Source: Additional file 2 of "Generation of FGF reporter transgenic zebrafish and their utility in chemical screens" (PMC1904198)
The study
The authors made transgenic zebrafish in which about 10 kb of sequence from the dusp6 gene, a target of FGF signalling, drives a destabilised green fluorescent protein (d2EGFP, half-life about 2 h). The line is meant as a live read-out of FGF signalling and as a tool for testing small molecules.

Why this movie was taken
It is part of the basic description of the reporter in living embryos. An untreated Tg(Dusp6:d2EGFP)pt6 embryo, held in 1% low-melting agarose in a glass-bottom dish, is filmed at low magnification. Single panel: green is d2EGFP fluorescence, overlaid on the DIC (transmitted light) image that shows the embryo's shape. The caption gives gastrula stage to 24-somite stage. The methods give 5 min intervals, from 6 hpf until 24 hpf; the 120 frames at 5 min would cover only about 10 h, so the exact interval and times in this file are unsure. No clock or scale bar is visible in the first and last frames.

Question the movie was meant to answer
Where and when is reporter fluorescence seen in the embryo as it develops, and how does its pattern change over time?

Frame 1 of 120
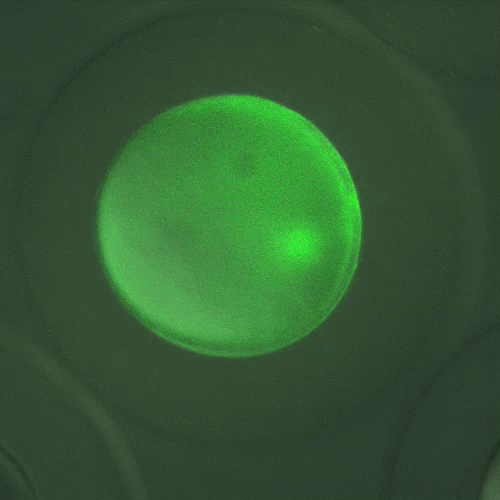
The embryo is in late gastrulation, a sheet of blastoderm cells wrapped around a single large yolk cell inside its chorion, with no body axis visible in this view. FGF ligands bind receptors on these cells and activate Ras and ERK, which switch on targets through ETS transcription factors. One target, dusp6, encodes a phosphatase that removes phosphate from ERK and so limits the signal that induced it. Here dusp6 regulatory sequence drives d2EGFP. Because the protein decays with a half-life of about 2 h, the glow reports recent transcription, blurred by the time needed to make, fold and lose it. The movie asks where this response arises as the germ layers form, the axis extends and somites are added.

At present d2EGFP is uneven: one side of the embryo is brighter along its rim, and a compact patch stands out near that side. The patch is probably the dorsal forerunner cells, which a companion movie of this line shows glowing as a cluster that gathers toward the caudal end from late gastrula to bud stage. These cells travel at the leading dorsal margin, so the bright side is probably dorsal, although neither the margin nor the blastopore is resolved. The weaker, diffuse glow elsewhere could include yolk autofluorescence and out-of-focus reporter, so it cannot be read as FGF activity everywhere.

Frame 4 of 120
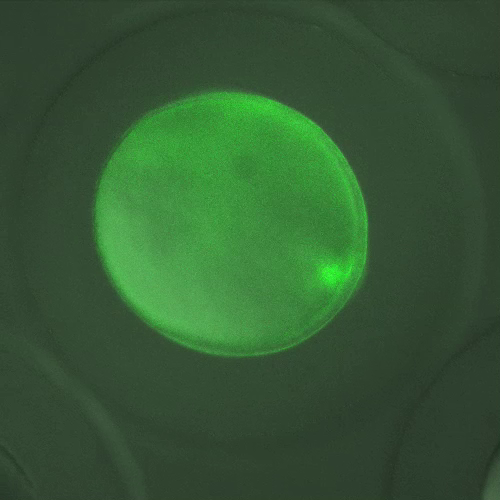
The d2EGFP-positive cells are changing position more than they are changing expression. The compact patch has travelled toward the nearby edge of the embryo, tightened, and now lies against a short bright streak in the blastoderm there, while the adjoining stretch of rim has dimmed. With a 2 h half-life, reporter should not be lost this fast over three frames, so this shift probably reflects cell movement together with rotation of the embryo, not FGF signalling turning off. Some of the sharpening may come from the patch nearing the focal plane.

A thin cell layer can be followed over the yolk on both sides of the patch, and the embryo has become about 3% longer without narrowing clearly. Both suit the end of epiboly, when the margin closes over the vegetal pole as cells converge and extend. The patch behaves as the dorsal forerunner cells do in a companion movie of this line, coalescing as they reach the caudal region. In other work these cells move deep to the tailbud and build Kupffer's vesicle (PMC4958335). Their glow means that they have recently transcribed the FGF target; no closing blastopore is resolved here.

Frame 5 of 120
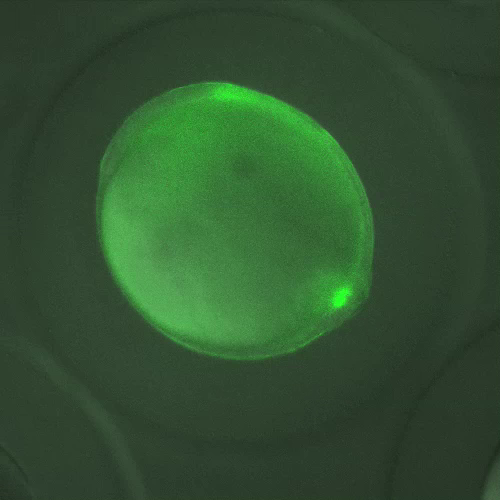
The embryo is now showing an axis: it has lengthened toward the pole holding the d2EGFP patch, and a thicker, mostly dim cell layer stands off the yolk at the opposite end. This fits the end of gastrulation, when convergence and extension build a head region at one pole and a tailbud at the other. The patch has compacted and brightened where the outline bulges slightly, strengthening the posterior reading. It is probably the dorsal forerunner cluster arriving at the new tailbud, as in a companion movie of this line, although single cells are not resolved.

A second d2EGFP domain now stands out at the edge of the dim anterior layer, trailing along one flank, probably the dorsal side. In other work, FGF responses in the early neural plate mark the prospective midbrain-hindbrain and hindbrain, a plausible identity. Its appearance within one frame, with the change in outline, is too sudden for growth or new transcription. A second embryo of this line, in another companion movie, shifts just as abruptly at the same stage, its cluster passing from a face-on to an edge-on view. Rotation into profile is therefore the likeliest cause, though the background dims slightly in this same step, so a refocus or pause in filming could contribute.

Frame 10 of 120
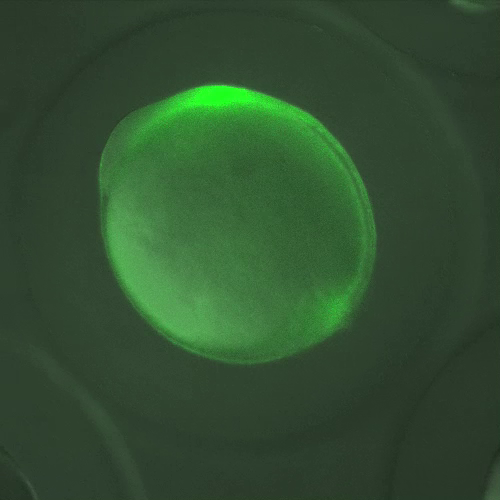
The neural plate is thickening along the dorsal side, and its d2EGFP domain behind the dim anterior tissue has become the strongest in the embryo. It jumped in brightness at first, then kept broadening more slowly as the outline there rose into a hump. The haze over the nearby yolk faded meanwhile, as expected if lateral cells converge on the midline, or if rotation brings the axis into profile. Continued growth after the jump makes me give more weight than before to new reporter, probably sustained FGF-ERK signalling in the prospective midbrain-hindbrain and hindbrain, though thicker tissue seen edge-on would also glow more.

The prospective forebrain bulges further yet stays dim, so the response remains regional. A fine contour now separates layers along the trunk; no somite boundaries are resolved.

The tailbud patch has lost its compact core and become a diffuse glow at the posterior edge. Its quick softening suggests cells spreading or moving out of focus, not FGF signalling shutting off.

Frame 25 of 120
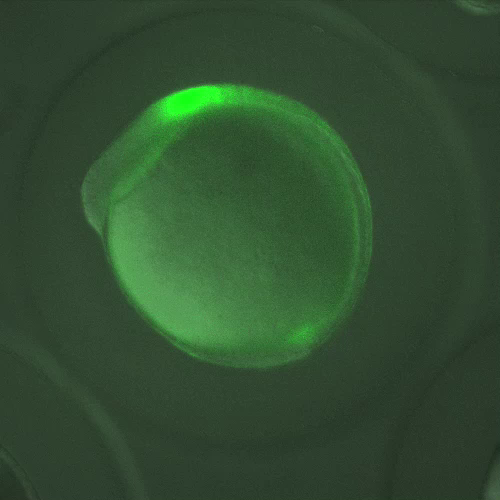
The embryo is lengthening its body axis in both directions around the yolk. The head tip advances down one side while the d2EGFP-positive tailbud region travels round the opposite pole toward it; rotation in the image plane would carry both the same way. Convergence and extension probably drive this, as the neural plate thickens into a keel. The head now stands well off the yolk, with a clear inner boundary. This suits early segmentation, though no somite boundaries are resolved.

The neural reporter domain has shifted forward with the head and gradually condensed into a deep, compact block with a sharper posterior edge. Sustained FGF-ERK signalling at the midbrain-hindbrain level, plus medial packing of responding cells, could produce this; saturation hides any change in transcription. The forebrain tip remains dim, but weaker signal lines the head's yolk-facing side.

The tailbud patch is compact again beneath dimmer outer tissue, so its earlier softening was probably focus or position, not dispersal. The ventral yolk haze persists, favouring autofluorescence.

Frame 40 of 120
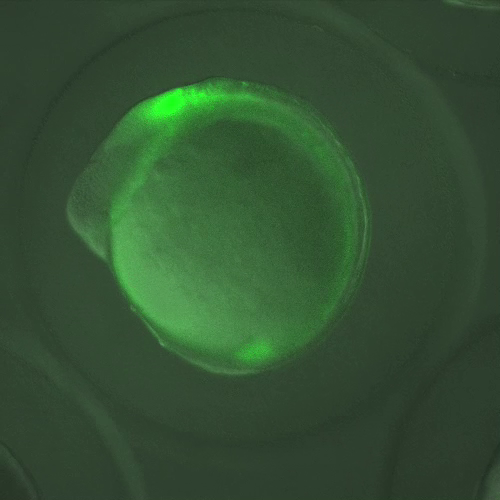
The embryo keeps extending its axis around the yolk while the neural FGF response narrows. The head tip and the d2EGFP-positive tailbud patch advance steadily toward each other ventrally, in opposite rotational senses, so whole-embryo rotation cannot explain both.

The saturated neural block gradually shortens from its posterior end, leaving a compact anterior core and a weaker, patchy stretch behind it. In other work, FGF signalling resolves into an isthmic centre at the midbrain-hindbrain boundary and a hindbrain centre around rhombomere 4. The core is therefore probably the boundary, with reporter declining behind it as transcription slows and d2EGFP decays. The gradual loss allows this, but elongating tissue or changing depth could also dilute the signal.

The trunk has thickened and now shows a d2EGFP-positive band beneath dimmer dorsal tissue, though it cannot be assigned to neural keel or mesoderm. Somite boundaries remain unresolved. The tailbud patch stays compact, consistent with continuing posterior FGF signalling during elongation.

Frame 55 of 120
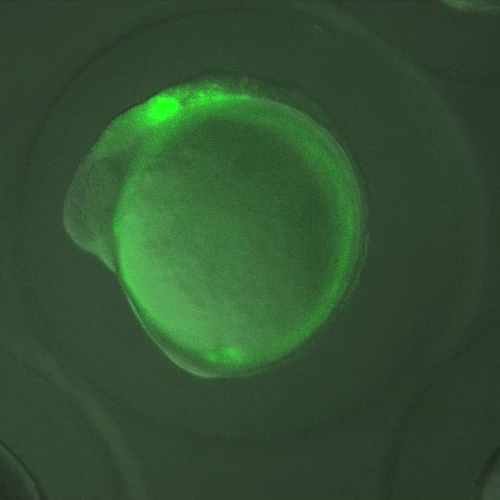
The tailbud's d2EGFP-positive cluster is opening up. The single patch divides into two bright bodies, and the gap between them darkens steadily until they are clearly separate. A companion movie of this line shows Kupffer's vesicle forming in reporter-positive cells from about the 6-somite stage, so the gap is probably its lumen opening between lining cells that arose from the forerunner cluster. The tailbud still advances ventrally and bulges outward, while the head tip moves little.

The neural FGF response is resolving into separate territories. The core I read as the midbrain-hindbrain boundary shrinks to its smallest saturated area about halfway through this interval, then begins to enlarge as it rounds up, and a dimmer gap opens between it and the patchy hindbrain signal. Isthmic cells probably keep transcribing the reporter while cells just behind them stop and d2EGFP decays, although folding of the neural keel could also separate the domains.

The head tip has rounded, and an oval contour now shows within its dim tissue, probably an optic vesicle. Faint signal reaches forward from the core into the probable midbrain.

A fluorescent band along the trunk gradually brightens, faster than the yolk, and becomes traceable nearly to the tailbud. It hugs the yolk surface, so it may be reporter in deep trunk tissue or signal from the yolk's surface layer seen edge-on.

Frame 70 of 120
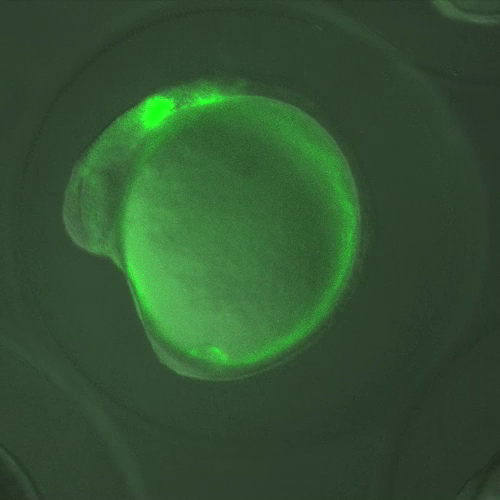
The embryo is consolidating its separate FGF-responsive regions while the tailbud continues to extend ventrally. The presumed midbrain-hindbrain boundary core deepens toward the yolk and becomes more upright with sharper edges, and its saturated area grows by nearly half. This is expected if more isthmic cells transcribe the reporter, or do so more strongly, while the neural keel folds into a constricted boundary. Behind it, patchy hindbrain d2EGFP gradually gathers into a brighter streak near the yolk, leaving dimmer tissue dorsally; ventral retention of the response or changing depth could explain this.

The probable optic contour has become clearer, and faint signal now marks the anterior dorsal head edge. This may be an early forebrain response, since FGFs are made at the anterior neural border in other work, but it is too weak to assign.

The band on the yolk side of the trunk narrows and brightens posteriorly, while its anterior part looks deeper and more diffuse. In the tailbud, the two d2EGFP-positive bodies stay apart across the dim gap. The one nearer the trunk brightens into a curved streak on the yolk-facing side, and the one nearer the tail tip is smaller and weaker. They probably lie on opposite walls of Kupffer's vesicle, with the dim gap as its lumen, although no complete lining is resolved.

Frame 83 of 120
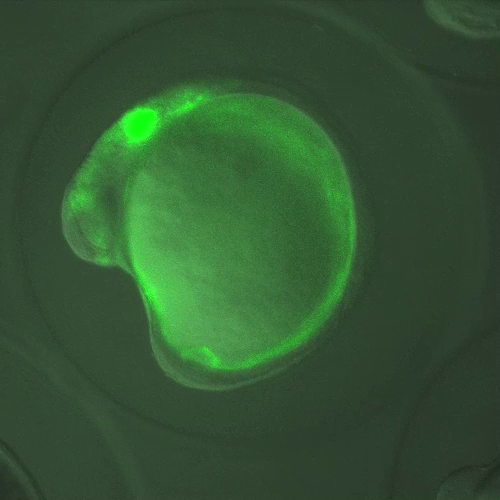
The forebrain is turning on its own FGF response, separate from the midbrain-hindbrain boundary. The faint d2EGFP at the dorsal head edge builds gradually into a distinct patch beside the optic contour, and smaller spots emerge along the contour's yolk-facing side and at the ventral head edge. Their steady growth while the head barely moves favours new reporter over rotation, though depth may contribute. In other work, Fgf3, Fgf8 and Fgf24 are made in the forebrain and ectoderm dorsal to the optic vesicles and set nasal identity in the retina (PMC4712879); the dorsal patch may respond to such sources, but none of the patches can be assigned individually.

The isthmic core rounds up and shifts slightly headward, and its saturated area grows by about two-fifths, so its output or the number of responding cells is probably rising too. The hindbrain streak tilts and becomes patchier, perhaps through brain folding or patterning by rhombomere.

The tailbud swells outward as the yolk between it and the head indents, consistent with continued axis elongation. The d2EGFP-positive streak curves into an arc on its yolk-facing side, while the weaker body toward the tail tip fades into the haze. The outer tail tissue remains dim. The yolk edge brightens at the indentation, but autofluorescence seen edge-on could explain that.

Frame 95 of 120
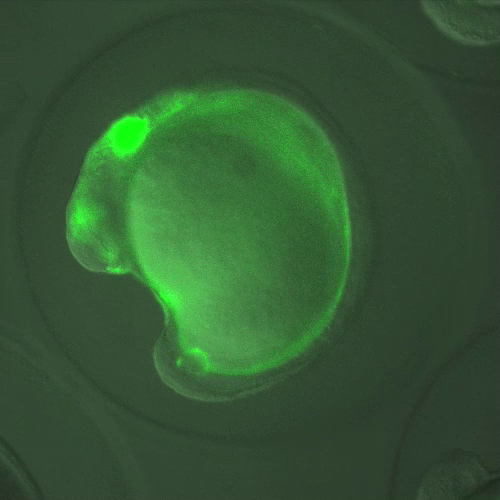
The tailbud is beginning to lift away from the yolk, as axis elongation and yolk remodelling deepen the indentation on its ventral side. As it rounds outward, the d2EGFP-positive arc gradually curls around a small, darker, rounded space, and a separate bright spot stands out again on the side toward the tail tip, where a weaker body lay before. A companion movie of this line shows the same ring as Kupffer's vesicle, so the arc and spot are probably parts of its FGF-responsive lining, although single cells are not resolved. The outer tail tissue stays dim.

The forebrain's dorsal patch steadily brightens and spreads inward, and the spots beside the optic contour and at the ventral head edge become more distinct. Their continued rise supports local reporter production, probably FGF-ERK signalling in the telencephalon and optic stalk region. The isthmic core moves headward with the surrounding brain and its saturated area grows by over a quarter, so its response is not simply holding steady, though saturation hides the brightness within it. Behind it, the hindbrain streak becomes weaker and more diffuse, and the band along the trunk's yolk side thins posteriorly; falling transcription followed by reporter decay could explain both, as could changing depth.

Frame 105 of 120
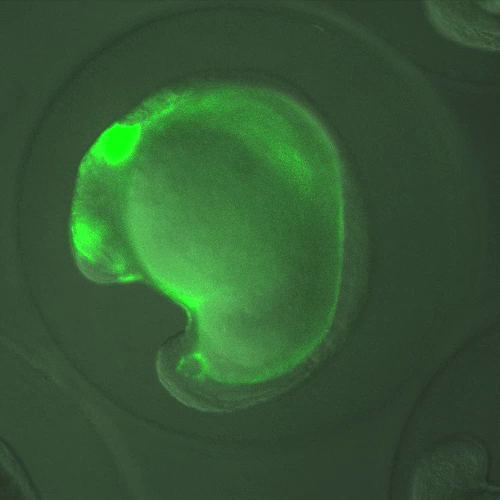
The forebrain is strengthening and sharpening its FGF response as the brain reshapes. Its dorsal d2EGFP patch brightens steadily, its brightest part covering nearly four times the area, and gains a crisp edge against the optic contour. This suits continued reporter production at a tissue boundary, probably between telencephalon and eye. The spots beside the eye and at the ventral head edge persist with less change.

The isthmic core shifts headward and changes from rounded to angular, with a straighter posterior edge, probably as the midbrain-hindbrain constriction folds. Its saturated area grows by about a fifth, from more signal, more responding cells or both. Behind it, signal remains as a narrow yolk-facing line under speckled dorsal tissue, so the earlier weakening was not complete shutdown.

The anterior trunk glow gathers into a blunt-ended patch, separating from the thin band along the yolk. A slight roll of the trunk could explain this as readily as a new domain, and a layer on the yolk surface could carry the signal as well as the trunk itself.

The yolk indentation deepens and the tailbud curls further ventrally. The reporter arc now nearly encircles the small dark space, completing the ring expected of Kupffer's vesicle, while the outer tail tissue stays dim.

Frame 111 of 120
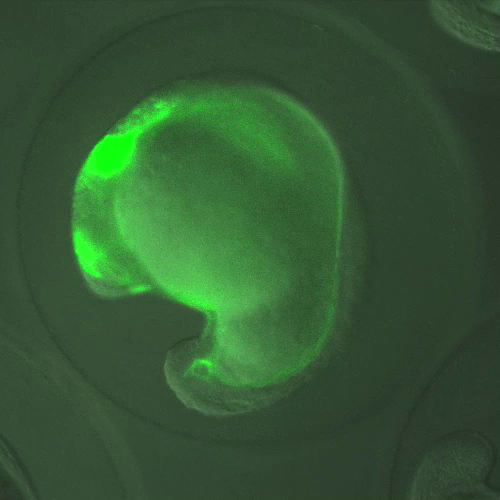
The embryo is now turning as a unit. The isthmic core, forebrain patch, eye spots, yolk indentation and tailbud shift gradually in one rotational sense, while the trunk patch on the far side moves the opposite way across the field. Muscle twitching is unlikely with so smooth a drift; continuing axis growth and yolk reshaping probably turn it. Some of the headward core movement in my earlier notes may therefore have been whole-embryo rotation, although the head moves farther than the tail, so it is also shifting on its own.

Against that motion, the forebrain's dorsal d2EGFP patch brightens and lengthens along the head edge, suggesting continued FGF-ERK signalling there, and the saturated core grows by nearly a quarter. The hindbrain streak strengthens and rejoins the tapered rear of the core, so its earlier weakening probably included a depth effect. The trunk patch fades and loses its blunt end, which favours roll over a new domain.

The thin trunk band weakens posteriorly. The ring around Kupffer's vesicle becomes smaller and flatter, brightest on one side, but keeps a dark centre. The vesicle may be starting to shrink, though tilt could look the same.

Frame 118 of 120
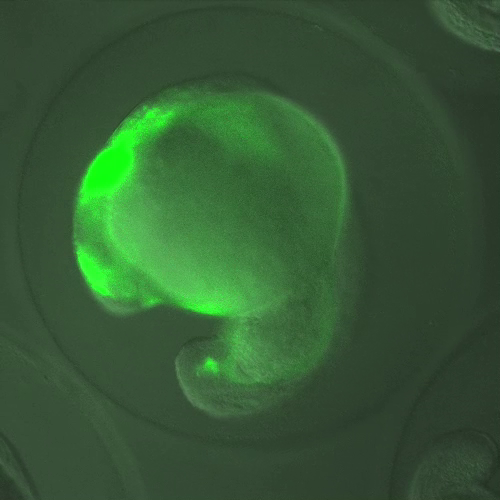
Kupffer's vesicle is probably collapsing. The d2EGFP-positive ring shrinks over the first few frames, its dark centre disappears, and it becomes one compact bright spot. A companion movie of this line shows the same change at about the 20-somite stage. In other work the lining cells converge into the lumen and then turn migratory, moving toward the tail tip (PMC12211557). No cells are seen leaving the spot here, and because the embryo is turning, tilt may exaggerate the loss of the centre.

The embryo keeps turning in the same rotational sense, carrying the head and tailbud together, but it is also rolling along its length. The trunk's thin fluorescent band fades and blurs posteriorly while a fine tissue texture appears there, and the outline gains a shallow waist where the main yolk meets the narrower posterior yolk. That waist may be the early yolk extension.

The forebrain patch fills in and smooths along the head edge, while the ventral head spot dims. The saturated isthmic core elongates, grows by over a third and joins a broader, brighter hindbrain streak. Continued FGF-ERK signalling probably maintains these brain domains, but the roll could account for part of their changed shapes and brightness.

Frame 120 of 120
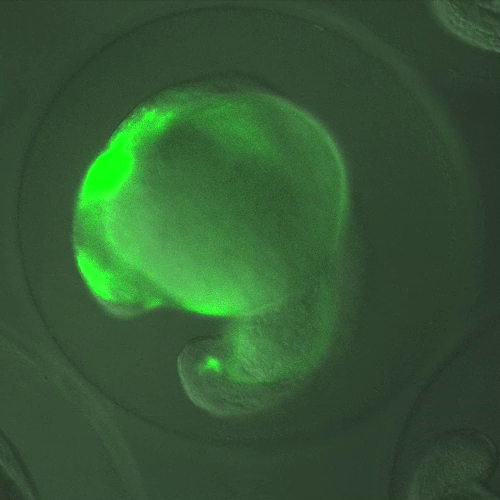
The embryo is holding its FGF-response pattern steady while it keeps turning slowly: the head and tailbud drift slightly in the same rotational sense as before. The d2EGFP domains in the presumed forebrain, midbrain-hindbrain boundary and hindbrain keep their relative positions and show no clear gain or loss. Two frames are probably too short for a 2 h reporter to reveal a change in transcription, and saturation would hide one in the isthmic core.

The tailbud spot stays compact with no dark centre, as expected of cells left by a collapsed Kupffer's vesicle, and it has not begun to spread toward the tail tip. The border between the main yolk and the narrower posterior yolk is slightly clearer, supporting an early yolk extension.

Over the movie, a broad early glow gives way to restricted brain territories and a small tailbud cluster, as expected if FGF signalling is reused locally during patterning. The neural response first narrowed to the isthmic core and then expanded again there and in the forebrain. Somite boundaries never became clear enough to confirm the final stage.

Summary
FGF ligands activate receptors, Ras and ERK, and ERK switches on dusp6, whose phosphatase product limits ERK. Here dusp6 sequence drives d2EGFP, which reports transcription over roughly the previous few hours. Times are uncertain; at 5 min per frame, the movie lasts about 10 h. The embryo already shows an axis by frames 5–10, so it probably starts in late gastrula rather than at 6 hpf.

At frame 1, d2EGFP is broad and uneven, with one compact patch, probably the dorsal forerunner cells, near a brighter rim. By frame 10 (about 45 min), a neural domain dominates behind the dim prospective forebrain, and a weaker patch marks the tailbud. Between frames 40 and 55 this patch splits around a dark gap, probably the lumen of Kupffer's vesicle. By frame 70 (about 6 h), the axis has extended around the yolk, and the neural response has separated into a probable midbrain-hindbrain boundary core and a hindbrain streak. Forebrain patches then emerge (frames 83–105), the tailbud lifts away from the remodelled yolk, and the vesicle's ring closes to a spot at about frame 114 (about 9.5 h).

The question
Largely answered. The movie shows the reporter passing from a broad glow (frame 1) to strong neural and weaker tailbud domains (frame 10), then to a separate boundary core and hindbrain streak (frames 55–70), with forebrain patches added late (frames 83–105). The saturated neural area falls to about a third between frames 20 and 47, then the core grows about sixfold by frame 120. The brain sequence is clear, although region names are inferred from position. The forerunner cells and Kupffer's vesicle are identified from the authors' companion movies of the same line. The gastrula pattern is poorly resolved because yolk haze and an abrupt reorientation between frames 4 and 5 obscure the margin. A band along the trunk brightens between frames 40 and 70, then thins and fades, but it hugs the yolk, and without a non-transgenic control it cannot be called reporter with confidence. Saturation hides brightness within the core, late rolling confounds trunk changes, and unresolved somites leave the 24-somite endpoint unconfirmed.

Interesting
First, the dusp6 reporter stays on in one lineage from forerunner cluster to vesicle lining to collapsed spot. Its continuity is clear and its identity well supported; whether the cells still receive FGF, or keep reporter made earlier, is open, though a 2 h protein could not last some 9 h. FGF receptor inhibition timed before lumen opening (frame 45) or before collapse (frame 114), with a sox17 marker, would show whether FGF is needed for either step.

Second, most outer tail tissue stays dim while the tail extends. FGF signalling is known in the zebrafish tailbud, so this may mean weak response, missing dusp6 regulatory sequence or insensitive imaging. Dimness is clear; its cause is not. Comparing d2EGFP RNA, endogenous dusp6 RNA and phospho-ERK would separate these explanations.

Third, the neural response shrinks and then expands, the boundary core growing from about frame 47 and the forebrain brightening from about frame 75. In a companion movie of a second embryo the head also brightens strongly late, although that embryo turns too. A second wave of local FGF signalling could drive this; I am moderately confident. Blocking FGF receptors just before frame 75 and following unsaturated confocal signal would test whether continuing FGF input is needed.

